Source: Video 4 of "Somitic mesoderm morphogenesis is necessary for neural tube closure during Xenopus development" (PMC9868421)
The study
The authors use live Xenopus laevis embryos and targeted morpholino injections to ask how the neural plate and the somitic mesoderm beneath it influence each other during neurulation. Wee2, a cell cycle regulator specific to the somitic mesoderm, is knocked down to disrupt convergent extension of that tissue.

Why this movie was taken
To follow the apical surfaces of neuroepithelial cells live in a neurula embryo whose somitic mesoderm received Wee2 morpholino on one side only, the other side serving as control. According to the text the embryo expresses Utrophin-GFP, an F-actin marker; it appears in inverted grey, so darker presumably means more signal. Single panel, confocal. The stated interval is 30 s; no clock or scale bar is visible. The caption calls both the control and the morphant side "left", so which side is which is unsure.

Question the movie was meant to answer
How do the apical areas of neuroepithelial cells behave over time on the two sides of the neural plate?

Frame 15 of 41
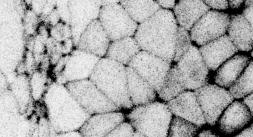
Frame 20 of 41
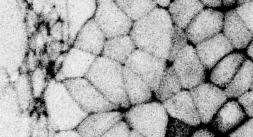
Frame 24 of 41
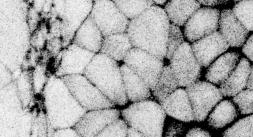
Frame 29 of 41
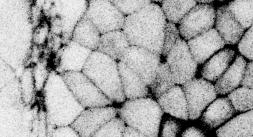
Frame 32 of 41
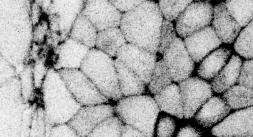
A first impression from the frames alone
One cell fills with apical F-actin, clears, then becomes a small rounded cell with a very thick ring. Frames show its apex darkening through about frames 15-22, clearing unevenly around frames 23-28, then becoming an oval pale profile inside one of the thickest actin rings in the field (frames 33-41). A medial pulse that relaxes would be expected to return to the starting polygon, but this cell ends with a new shape and a new actin arrangement. Inference: mitotic rounding, a cell bulging so the optical plane passes first through its apical cortex and then into its cytoplasm, early extrusion, or conversion of a medial network into a junctional ring. The study concerns a cell cycle regulator, but Wee2 is described as specific to the mesoderm, so a division here need not be related.

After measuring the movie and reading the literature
One frog cell darkens, rounds up and swells
In one frog embryo, a single surface cell of the forming neural tube fills with actin for a few minutes, clears from its middle, becomes a rounded cell with a thick actin rim and then looks much larger, possibly because it bulged up through the imaged slice; why it did so is untested.

What cannot be settled comes first. This is one cell in one embryo; there is no z-stack or chromatin marker, and nothing I read in the paper says whether the movie is a single optical section. The sequence is seen; its cause is not.

The cell, at the lower edge of the neural plate field, does what the first reader described. Its apical patch falls from grey 135-175 to about 40 between frames 16 and 23, then recovers to about 178 by frame 34, while neighbours stay flat. None of 26 other tracks on that side changed by more than 21 levels, against about 130 here. The fill closes in from the margins, clearing opens from the centre, and a thick ring remains. The outline stays angular during the fill and becomes an arc only by frames 37-41.

Supplementary Movie 5, right panel, is the same recording: its first five frames match Movie 4 frames 1, 11, 21, 31 and 41 at 0.96-0.98. It therefore settles identity but is not a repeat. It shows the whole cell filled at 10 min, ringed at 15, rounded at its upper end at 20 with the lower end still dark, then a larger capsule with a thinner rim at 25-40 min, 1.4-1.7 times its starting section. No cleft appears, only a faint band.

I favour a cell bulging up through a thin section, at about 50%: apical cortex, then obliquely cut cortex around cytoplasm, then a wider body. Several findings count against it. A simple dome should fill centre first, not last. Junction contrast drifts over the whole movie, so tissue relief is possible. A real medial-to-ring conversion at fixed depth would explain the inward fill, though not the later enlargement; black clipping prevents an actin-conservation test.

Mitotic rounding is the leading candidate cause, about 30%. Fly epithelial cells entering mitosis lose medial actin, gain a cortical ring and round up (PMC4359025), and divisions are common in this plate. Absence of visible division for 25 min counts against it. Extrusion remains possible.

Fig 5D puts the cell on the morphant side and shows part of a ring without comment. Supplementary Fig 2 uses the same recording but crops the cell out; Fig 6 and Supplementary Fig 3 show pulses, not this ending. Their scale bars conflict, so I give no physical sizes.

What is left as new is narrow: the order of fill, clearing, ring and swelling in one Xenopus cell. It is probably ordinary rounding or relief seen in section, and nothing ties it to the knockdown.

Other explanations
1. Mitotic rounding (about 30%, a cause that overlaps with bulging). For: polygon to arc; loss of medial signal with a thick cortical ring is published for mitotic fly epithelium. Against: no cleft or strong septum over the 25 min from ring to capsule (15-40 min, 5-min sampling); only a faint band; no chromatin marker. Two other ringed cells in the field also did not divide while watched.
2. Elevation or tilt of tissue through the plane (about 20%). For: other ringed cells with shaded walls on the same lateral side; another capsule enters at the right in Video5; junction contrast drifts over the movie. Against: adjacent cells keep crisp junction-level outlines.
3. Real conversion of a medial network into a cortical ring at fixed depth (about 20%). For: edge-inward fill; window signal stays high as the lumen clears (141 at f23, 143 at f29); Supplementary Fig 3 shows medial actin rising without area loss in this tissue. Against: later enlargement with rim thinning; clipping prevents a conservation test.
4. Extrusion or early detachment (about 15%, overlaps with bulging). For: rounding, swelling, and at 45 min polygonal cells occupy its lower site. Against: the view changes too much to follow it; no rosette or debris.
5. Ordinary unratcheted medial pulse (about 5%). Against: whole-apex fill and new final shape.
6. Display, bleaching, drift or splice artefact (under 3%). Against: flat neighbours, no frame jump, same event in a differently scaled file.

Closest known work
NEAREST: PMC4359025 (opened by passages), Drosophila notum: cells entering mitosis gain cortical F-actin, lose the apical medial F-actin mesh and become near-spherical. Same: medial signal lost, thick ring, rounding. Differs: no preceding whole-apex fill in the passages read; division shown there, not here. Left as new: only the order fill, clearing, ring, swelling in one Xenopus neural plate cell without visible division.
PMC10570144 (opened by passages): mitotic chick and mouse neuroepithelial cells constrict until anaphase (myosin enrichment shown), then re-dilate. Differs: pseudostratified amniote tissue with nuclear staging.
PMC9868421 (source): medial actin accumulation without area loss over morphant mesoderm. Same tissue and marker; differs in strength, rounding and ring.
PMC9340557 (opened by passages): divisions are counted throughout the Xenopus neural plate, so a division would be ordinary.
PMC4696517 (abstract only): cultured mitotic cells that cannot make lateral space are pushed out of confinement.

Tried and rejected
Whole-ray circle fit: rays ran into the neighbouring ring; replaced by a corner fit. Darken-and-recover detectors: rank the target first in the main movie but are dominated by edges or dot masks elsewhere. First registrations to Video5 (0.3-0.45; a check, 0.84-0.85 but clamped at the panel edge and with the wrong clock, frames 6-8) are superseded by strip matching, which recovers the exact expected frames. Two other ringed cells tested for a preceding fill: only weak edge-affected changes before the ring, 11 and 8 grey levels in the census tracks nearest them, so a ring does not require a visible fill. Physical sizes rejected because scale bars conflict. Ray-based area at Video5 frame 3 (660 px) judged unreliable.

